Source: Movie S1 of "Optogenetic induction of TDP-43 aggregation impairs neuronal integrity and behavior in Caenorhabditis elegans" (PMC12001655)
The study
The authors make C. elegans that express human TDP-43, a protein linked to ALS and frontotemporal lobar degeneration, fused to mCherry and to Cry2olig, a plant domain designed to cluster under blue light. The fusion (opto-hTDP-43) is driven in all neurons by the rgef-1 promoter. They compare worms kept in the dark with worms given blue light, and test neurons and behaviour.

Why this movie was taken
It belongs to the thrashing (swimming) assay. It shows opto-hTDP-43 worms cultured in the dark; a companion movie shows worms given 120 h of blue light from the L4 stage. In the assay, worms are washed and put in a 40 µl drop of M9 buffer on an unseeded plate, left for 30 s, and changes of head direction are counted for 30 s. Single transmitted-light view of one drop; no fluorescence is shown. No clock or scale bar is printed; frame interval not stated. The caption cites Figure 5b, but the thrashing data are in Figure 6b.

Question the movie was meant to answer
How do opto-hTDP-43 worms not exposed to blue light move in liquid, and how often do they bend?

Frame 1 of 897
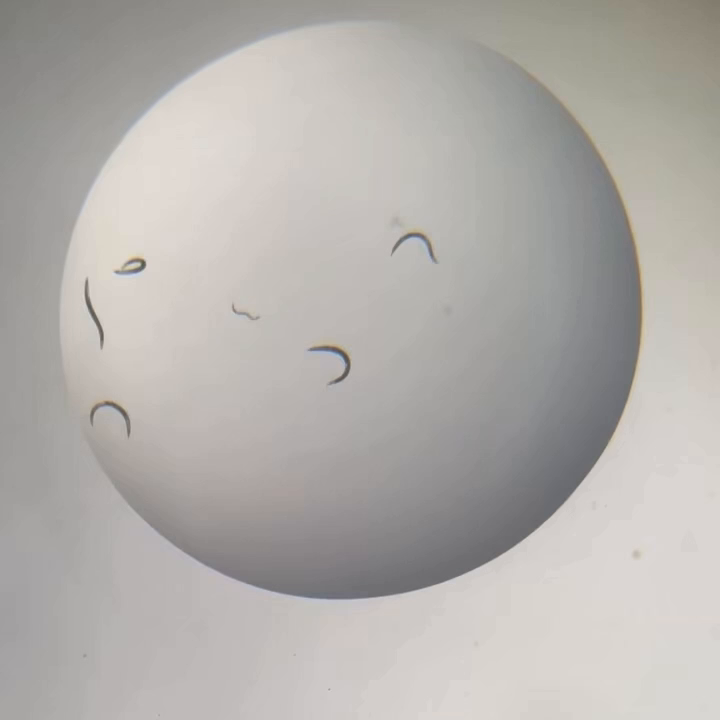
The drop holds a motor circuit being tested through its output. In C. elegans, cholinergic motor neurons contract body-wall muscle on one side while GABAergic motor neurons relax the opposite side, and stretch feedback along the body helps the bend travel and alternate. On agar this gives a crawling S-wave. In buffer, where resistance is low, worms normally make longer-wavelength, C-shaped bends at about one to two cycles per second. Here every neuron should carry opto-hTDP-43, but without blue-light culture Cry2olig should remain largely unclustered. The movie therefore asks how well the circuit drives swimming when the protein is present but not deliberately clustered; overexpressed TDP-43 could still impair neurons by itself.

Five large worms, probably adults, are in the liquid. Three are held in deep single C-bends, one is folded so far that its ends nearly meet, and one is almost straight with a shallow S, as expected of a worm passing between opposite bends. These differing postures suggest unsynchronised swimmers, with muscle able to bend the body strongly. A much smaller, thinner worm with several short bends is probably a young larva, and should not be pooled with the adults. One frame cannot distinguish active strokes from held postures, nor give a bending rate.

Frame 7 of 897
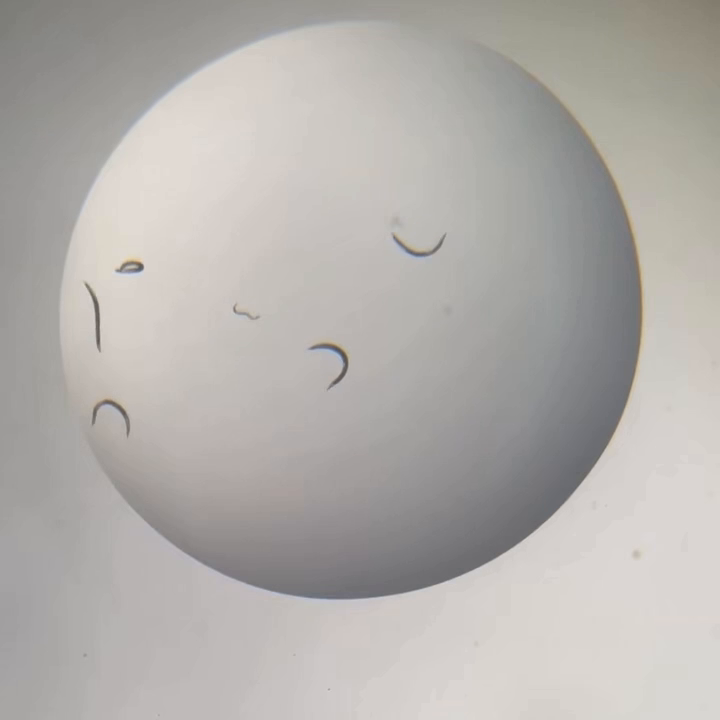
The dark-cultured worms can complete a fast, full-depth stroke, but not all are stroking now. The worm farthest from the others swings from one deep C-bend through a shallow S into the opposite C within six frames. Its reversal starts at one end, where the tip was already turning outward, and spreads along the body. That end is probably the head if the worm is swimming forward. Underneath, excitation probably switches to the opposite muscle, with GABAergic relaxation of the old side and stretch feedback carrying the bend along. The worm near the drop's edge also forms a C, then largely straightens.

My earlier word "held" was wrong for the first worm, but suits the others better: the central C only opens slightly at one end, while the folded worm, the remaining C and the larva barely change. They may be pausing, moving slowly or impaired; this interval is too short to tell. If the 897 frames span the 30 s count, the full reversal took about 0.2 s.

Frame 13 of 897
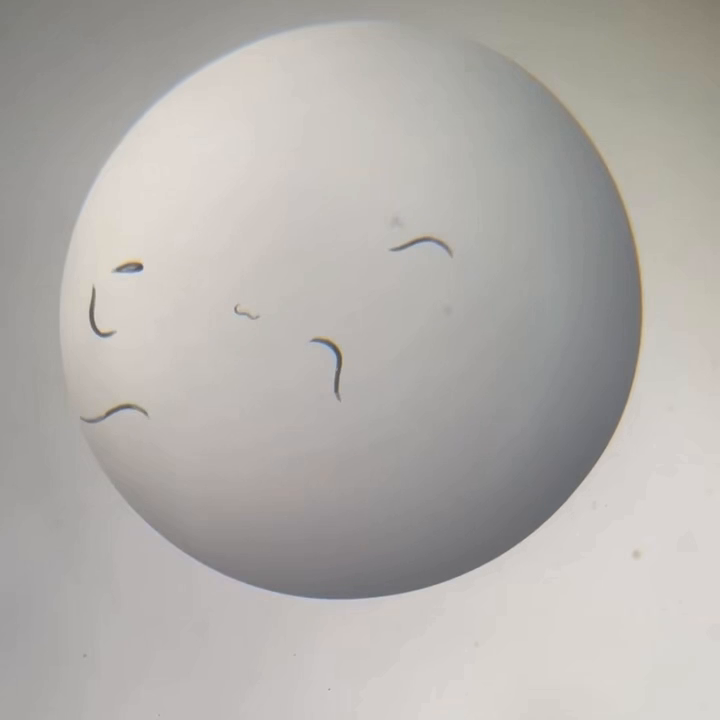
Four of the five adults are now stroking, so dark-cultured worms with pan-neuronal opto-hTDP-43 can still alternate body bends. My earlier "held" was wrong for the central worm and the remaining C, which were probably near the end of a stroke. In both, one end swings outward while the rest keeps the old curve. One passes into an S, while the central worm stays hooked at its trailing end. The worm near the drop's edge curls from one end into a J. This end-to-end delay fits a travelling wave, probably led by head motor neurons and relayed by motor-neuron stretch feedback, although head identity is still inferred.

The farthest worm straightens and bends back toward its original side, showing repeated alternation. Its cycle is not quite closed after 12 frames, so it must beat slower than about 2.5 Hz if the movie lasts 30 s, still within or close to the usual swimming range.

The folded worm only narrows its loop and the larva barely moves, so neither shows a clear stroke yet.

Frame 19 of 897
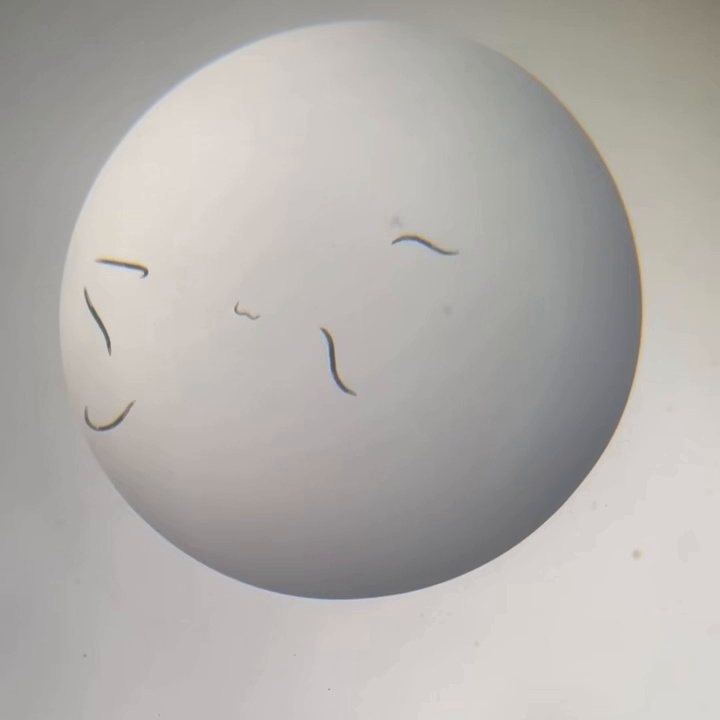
All five dark-cultured adults now show active bending. The folded worm, which I suggested might be paused or impaired, opens from a closed loop into a nearly straight body with one end still hooked. The fold shifts toward that end as the rest straightens, as expected if relaxation of the contracted side travels along the body. Its very deep bend is a coiled posture, but it can release it quickly; whether this worm coils repeatedly is still unknown.

The worm nearest the drop's edge uncurls from the same end that curled first, suggesting that this end leads and is probably the head. The lowest worm completes its passage from S to opposite C, while the central worm's leading end curves the other way before its rear hook fades.

The farthest worm reaches its original-side C at about frame 16, then starts reversing again. That refines its cycle to roughly 15 frames, still about 2 Hz under the assumed 30 s duration. The larva barely moves, for reasons these frames cannot reveal.

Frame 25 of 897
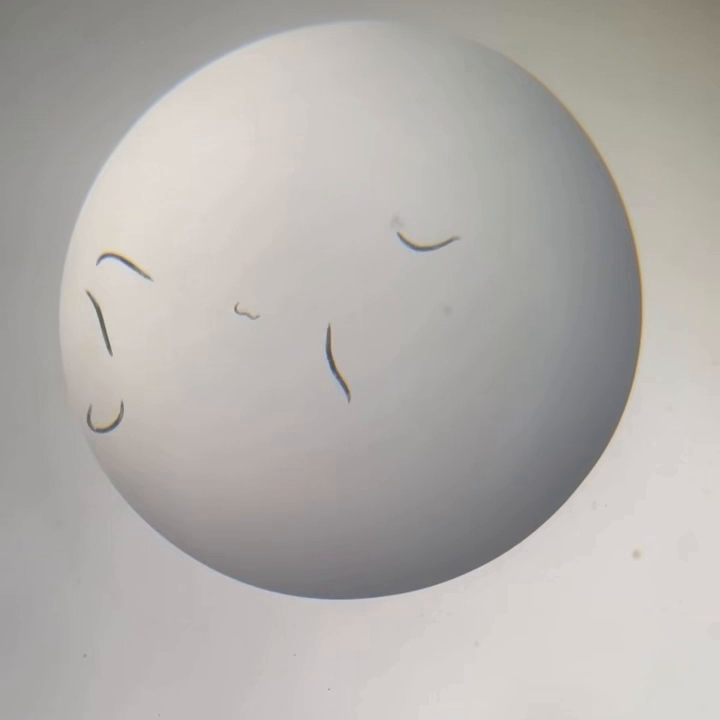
The dark-cultured adults keep alternating, but their strokes are not equally symmetric. The farthest worm reaches the opposite C by frame 23, roughly 16 frames after its last one, then begins opening from the leading end. This supports my estimate of about 2 Hz, still assuming a 30 s movie. In the central worm a shallow C sweeps toward the trailing end, and the lower tip then flips the other way, as expected for a head-led wave.

The formerly folded worm loses its trailing hook, straightens, and then bends at the opposite end toward the same side as the old fold, with no clear opposite bend visible between. Its drive may be biased to one side, or its counter-stroke may be brief and shallow; counting full alternations could miss such strokes.

The lowest worm deepens its C into a U without yet reversing, while the worm nearest the drop's edge makes only a shallow arc before straightening. These differences could reflect phase or worm-to-worm variation, so they do not show impairment. The larva remains essentially still.

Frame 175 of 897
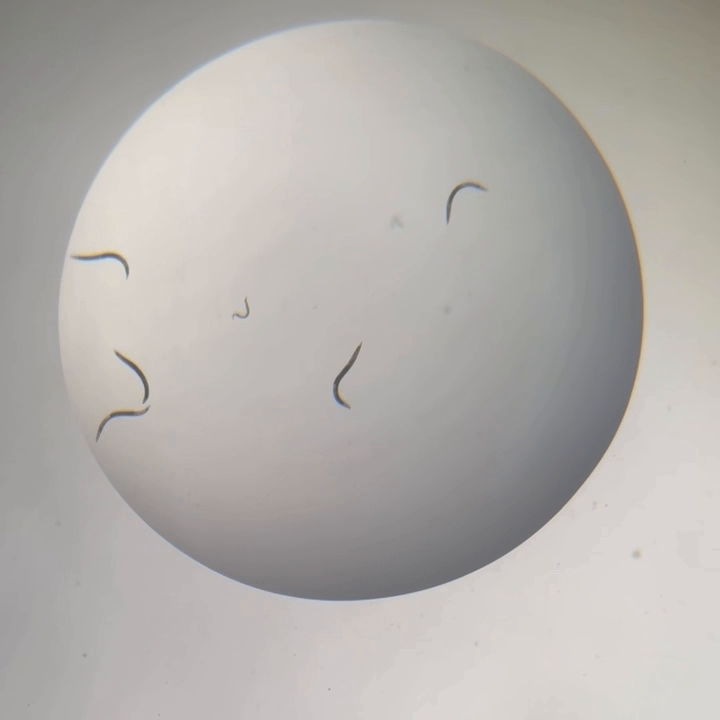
The dark-cultured worms are still swimming about 5 s later (if the movie lasts 30 s), but they have separated into fast and slow strokers. The farthest worm repeats each deep C after about 15 frames, the same roughly 2 Hz as before, so its circuit and muscle show no sign of tiring. The worm near the drop's edge now makes full bends to both sides every 17–18 frames, despite touching its lower neighbour.

The others are slower. The lower neighbour keeps a C for about 12 frames before reversing, and the central worm stays almost straight for a similar time before hooking again on the same side. This could be delayed switching between opposing motor neurons, normal pausing or, for the lower worm, contact.

The formerly folded worm, if I still have the right one, passes from a U to an opposite C, weakening my one-sided-drive idea. The larva has changed posture slowly, so it is alive and not still.

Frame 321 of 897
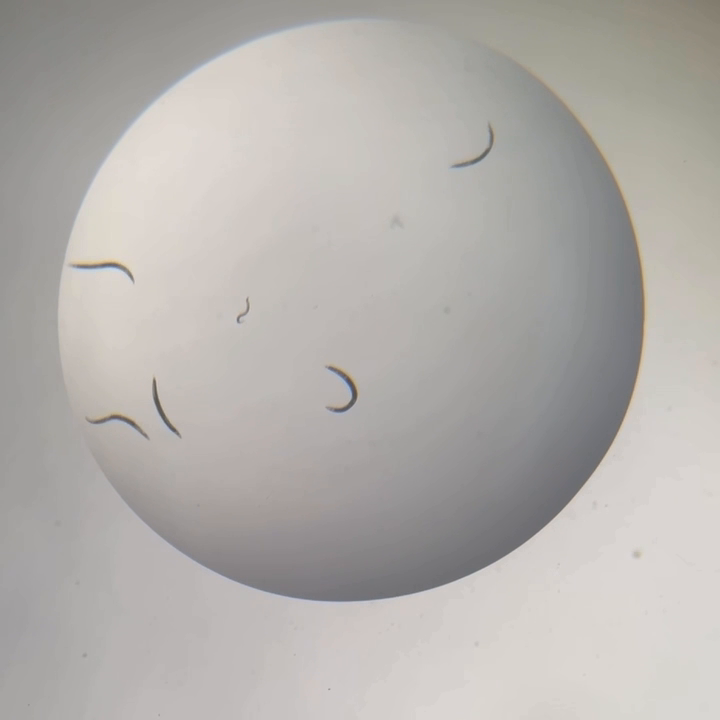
One dark-cultured adult has now stopped stroking while the other four keep swimming, so the group's output is becoming more uneven, about 10.7 s in if the movie lasts 30 s. The central worm keeps the same deep C for at least 24 frames, about 0.8 s, with almost no movement even of its ends. Because a relaxed worm should drift toward straight, one side's muscle is probably under sustained cholinergic drive while the rhythm that switches sides is stalled. Wild-type worms in liquid also interrupt swimming with motionless, bent pauses of widely varying length (PMC7478975), so this could be normal, or a mild effect of TDP-43 expression without clustering. This movie cannot separate them.

The farthest worm still repeats its deep C every 16–18 frames, about 1.8 Hz, slightly below its opening tempo. The formerly folded worm bends fully both ways over roughly 20–24 frames, further weakening my one-sided-drive idea. Of the neighbouring pair, the upper reverses quickly but makes shallower later bends, while the lower holds an arch, straightens, and arches again on the same side. The larva barely moves.

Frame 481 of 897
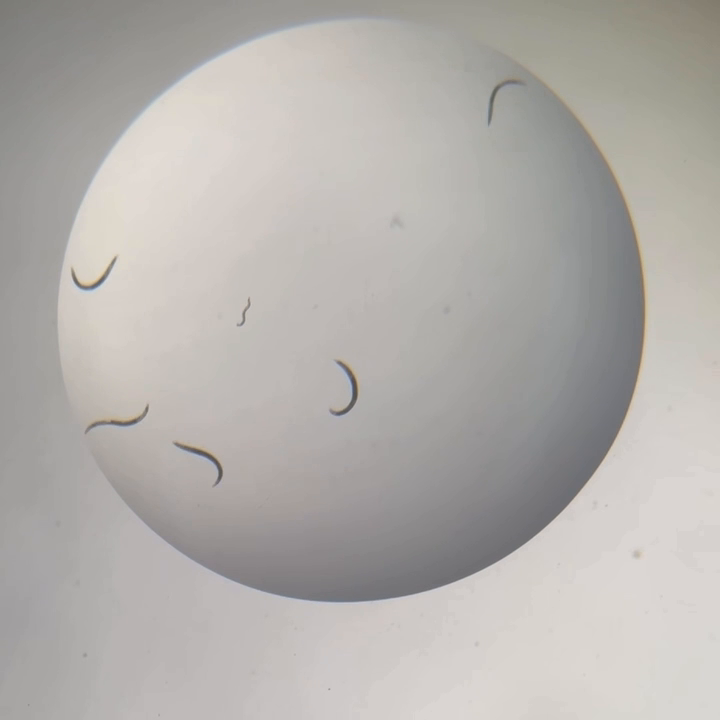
The central dark-cultured worm has resumed moving, so its earlier stall was reversible, about 16 s in if the movie lasts 30 s. It spends about nine frames in a shallow S, then bends slowly into a C on the same side as before, deepening it without reversing. Its muscle can still contract, so slow rhythm generation or switching is more likely than muscle failure, though normal variation remains possible.

The fast strokers persist. The farthest worm repeats deep bends to both sides every 16–18 frames, about 1.75 Hz. The inner worm of the neighbouring pair does so about every 20 frames, near 1.5 Hz, and its bends are no longer shallow. Its partner holds a C for roughly 15 frames before opening from one end. The two have separated, which weakens my contact explanation, although the drop's edge may still hinder it.

The remaining worm, the formerly folded one, goes from one deep U to the next in about 24 frames, with only a shallow arch the other way between them, so some side bias may remain. The larva moves only slightly.

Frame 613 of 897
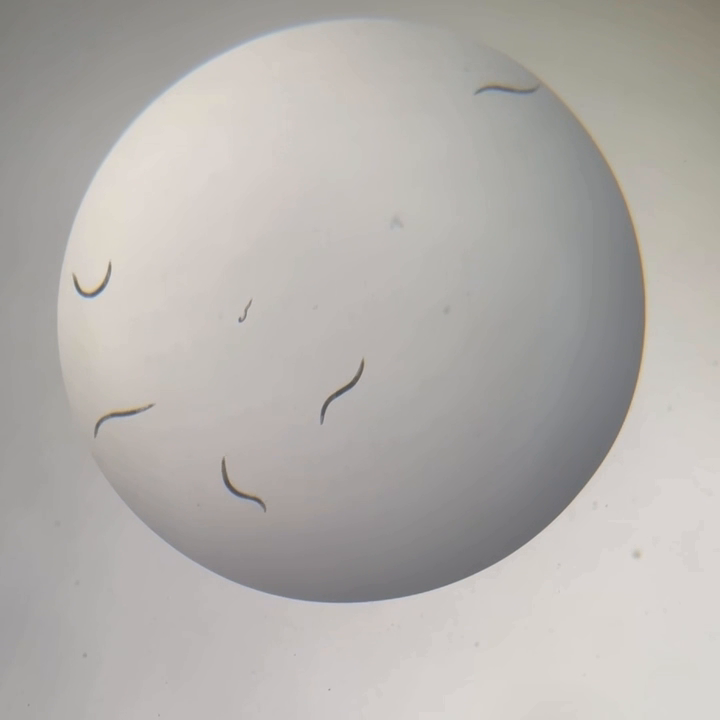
Tempo now varies within single dark-cultured worms from one stroke to the next, about 20.5 s in if the movie lasts 30 s. In the pair, the usually fast inner worm stays nearly straight for about nine frames, then its leading end bends one way and, within about six frames, the other. Its usually slow partner passes from a deep U to the opposite arch in about 12 frames, so a slow worm can make a quick stroke. A straight pause suggests balanced, low drive to both sides' muscle, unlike the central worm's one-sided C.

That central worm now switches sides, but slowly: from frame 595 its lower end swings outward, and it is still in an S at 613. Command switching and propagation therefore work, only at low tempo.

The farthest worm keeps its 16–18-frame cycle, without clear fatigue. The formerly folded worm makes deep bends both ways, about 15 frames apart, weakening the remaining side-bias idea. The larva only curls one tip.

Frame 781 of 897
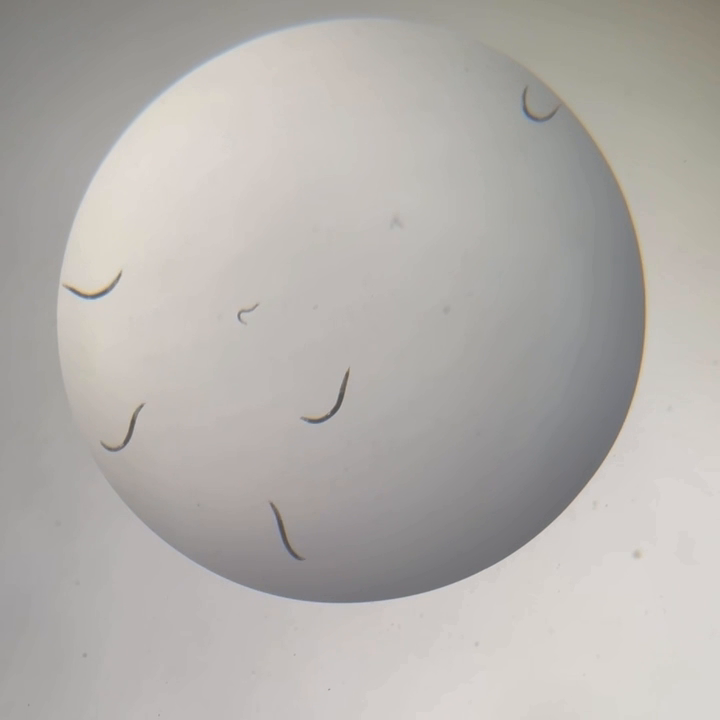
Late in the assay, about 26 s in if the movie lasts 30 s, the dark-cultured worms still swim, and the slow ones seem limited by dwell time rather than stroke speed. The central worm keeps a shallow S for about nine frames, then its lower end sweeps through straight into the opposite bend within about six and stays there. Its muscle and wave propagation therefore work, but the switch between sides comes late, which refines my earlier "low tempo".

The lower edge worm half-straightens, re-folds on the same side into a hairpin, then reverses within about nine frames, so its circuit can skip a counter-stroke. Its upper neighbour, the formerly folded worm, alternates fully, about 1.1 Hz.

The worm that began nearest the drop's edge has swum clear of that group and is now the lowest, bending both ways every 16 frames, about 1.9 Hz. The farthest worm takes 18–20 frames and makes a shallower counter-bend; it now lies along the drop's edge, so contact is a more likely explanation than fatigue, although mild fatigue is possible. The larva slowly re-curls. Without controls, none of this variation can be assigned to unclustered TDP-43.

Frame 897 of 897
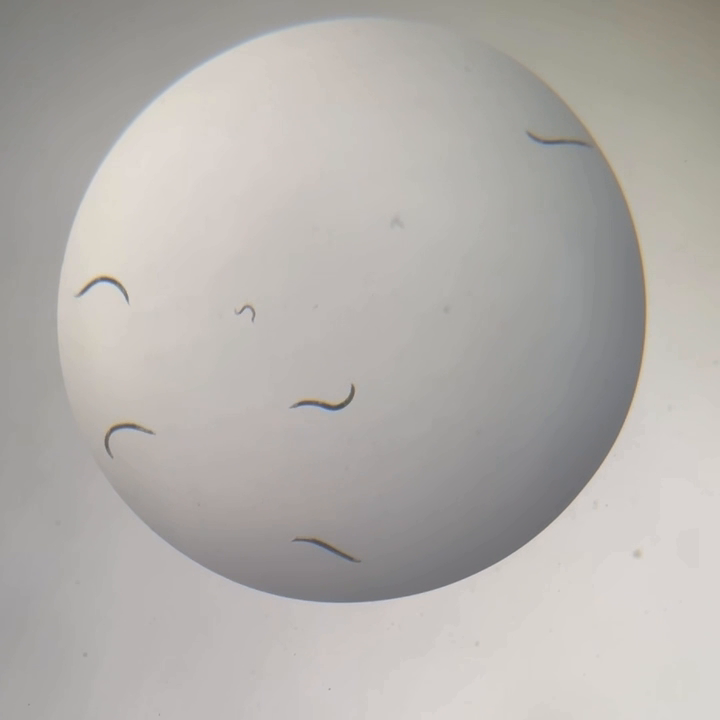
At the end of the assay (about 30 s if that is the movie's length), the dark-cultured worms still drive alternating bends, so unclustered opto-hTDP-43 has not stopped swimming. The lowest worm still repeats every 16–18 frames, about 1.75 Hz. The farthest now takes 20–22 frames, near 1.4 Hz, against almost 2 Hz at the start. Its leading end is against the drop's edge, so obstruction or mild fatigue could be slowing it. The upper edge worm takes about 15 frames between opposite bends, close to 1 Hz.

The lower edge worm arches deeply, straightens, then arches again on the same side, skipping its counter-stroke as before. Excitation probably fails to switch sides at times, though the drop's edge may interfere.

The central worm holds a hairpin for about nine frames, then one end uncurls outward over roughly 15 while the other stays hooked. This corrects my view that only dwell time limits it: the bend can also travel slowly. The larva slowly uncurls one tip. Whether any of this reflects TDP-43 requires non-transgenic worms; the effect of clustering requires the blue-light group.

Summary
Swimming depends on motor neurons contracting body-wall muscle on one side while the other relaxes, probably with stretch feedback carrying each bend along the body. In these dark-cultured worms, pan-neuronal opto-hTDP-43 leaves that cycle working: by frame 19 (about 0.6 s, if the movie lasts 30 s) all five adults bend actively.

They then diverge. The farthest worm cycles at about 1.9 Hz until about frame 85, then near 1.75 Hz, slowing clearly only at the very end, against the drop's edge. The worm that began nearest the edge is almost as fast. The formerly folded and lower edge worms are slower, and the lower one repeatedly re-bends on the same side.

The central worm mostly dwells. It keeps one deep, one-sided C from about frame 271 to 439 (about 5.6 s), with a partial opening near 361, relaxes to a shallow S near 461, then holds the C again from about 473 to 553. It bends fully to the other side near frame 667, so muscle failure is unlikely. The larva changes posture only slowly.

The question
Largely answered for these five animals. Worms not exposed to blue light swim with deep, alternating C-bends that travel along the body from one end (frames 1–25), and in the two fast worms that end faces the direction of travel, as a head should. Over the whole movie the farthest worm changes bend direction 103 times (about 51 cycles), and the worm that began nearest the edge about 100 times, less certain while it touched its neighbour. The formerly folded worm makes about 74 changes, the lower edge worm about 60, and the central worm about 22, mostly without crossing fully to the other side. Counting every partial re-bend, as here, raises the slow worms' scores.

Rates in Hz rest on an assumed 30 s, and five adults cannot give a reliable group rate. In the companion blue-light movie, three adults make roughly 45–70 changes over a similar number of frames and a fourth spends long periods coiled. That fits slower swimming with clustering, but one drop each, with approximate counts for coiling worms, is no test. Whether unclustered TDP-43 itself slows swimming needs non-transgenic worms; in another strain, pan-neuronal human TDP-43 reduces thrashing and causes coiling (PMC10163325).

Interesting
First, the central worm alternates between long one-sided holds and brief switches; it is in the deep C on one side for about half the movie. This could be normal, since wild-type swimmers also pause motionless in a bent posture for anything from under a second to minutes (PMC7478975), or it could be unreliable switching between sides. I am confident of the dwelling, not its cause. Calcium imaging of motor neurons and muscle during holds, in transgenic and control worms, would test this.

Second, only the fast strokers travel: the worm that began nearest the edge ends about 4.6 body lengths away and the farthest worm about 2.7, whereas the three slower worms end within about half a body length of where they began. Effective thrust may therefore rise with tempo. The larva does not drift, which argues against fluid flow unless it rests on the agar, but two slow worms lie at the drop's edge, which may hold them. Tracking many worms in larger drops, scoring rate, amplitude and displacement, would test it.

Third, the larva barely swims, although a small worm in the blue-light movie strokes rhythmically. This one could be in moult-associated lethargus, injured, or more sensitive to the transgene. The sluggishness is clear, but one animal makes the cause speculative. Staged transgenic and non-transgenic larvae, with mCherry measured and moulting scored, would separate these explanations.

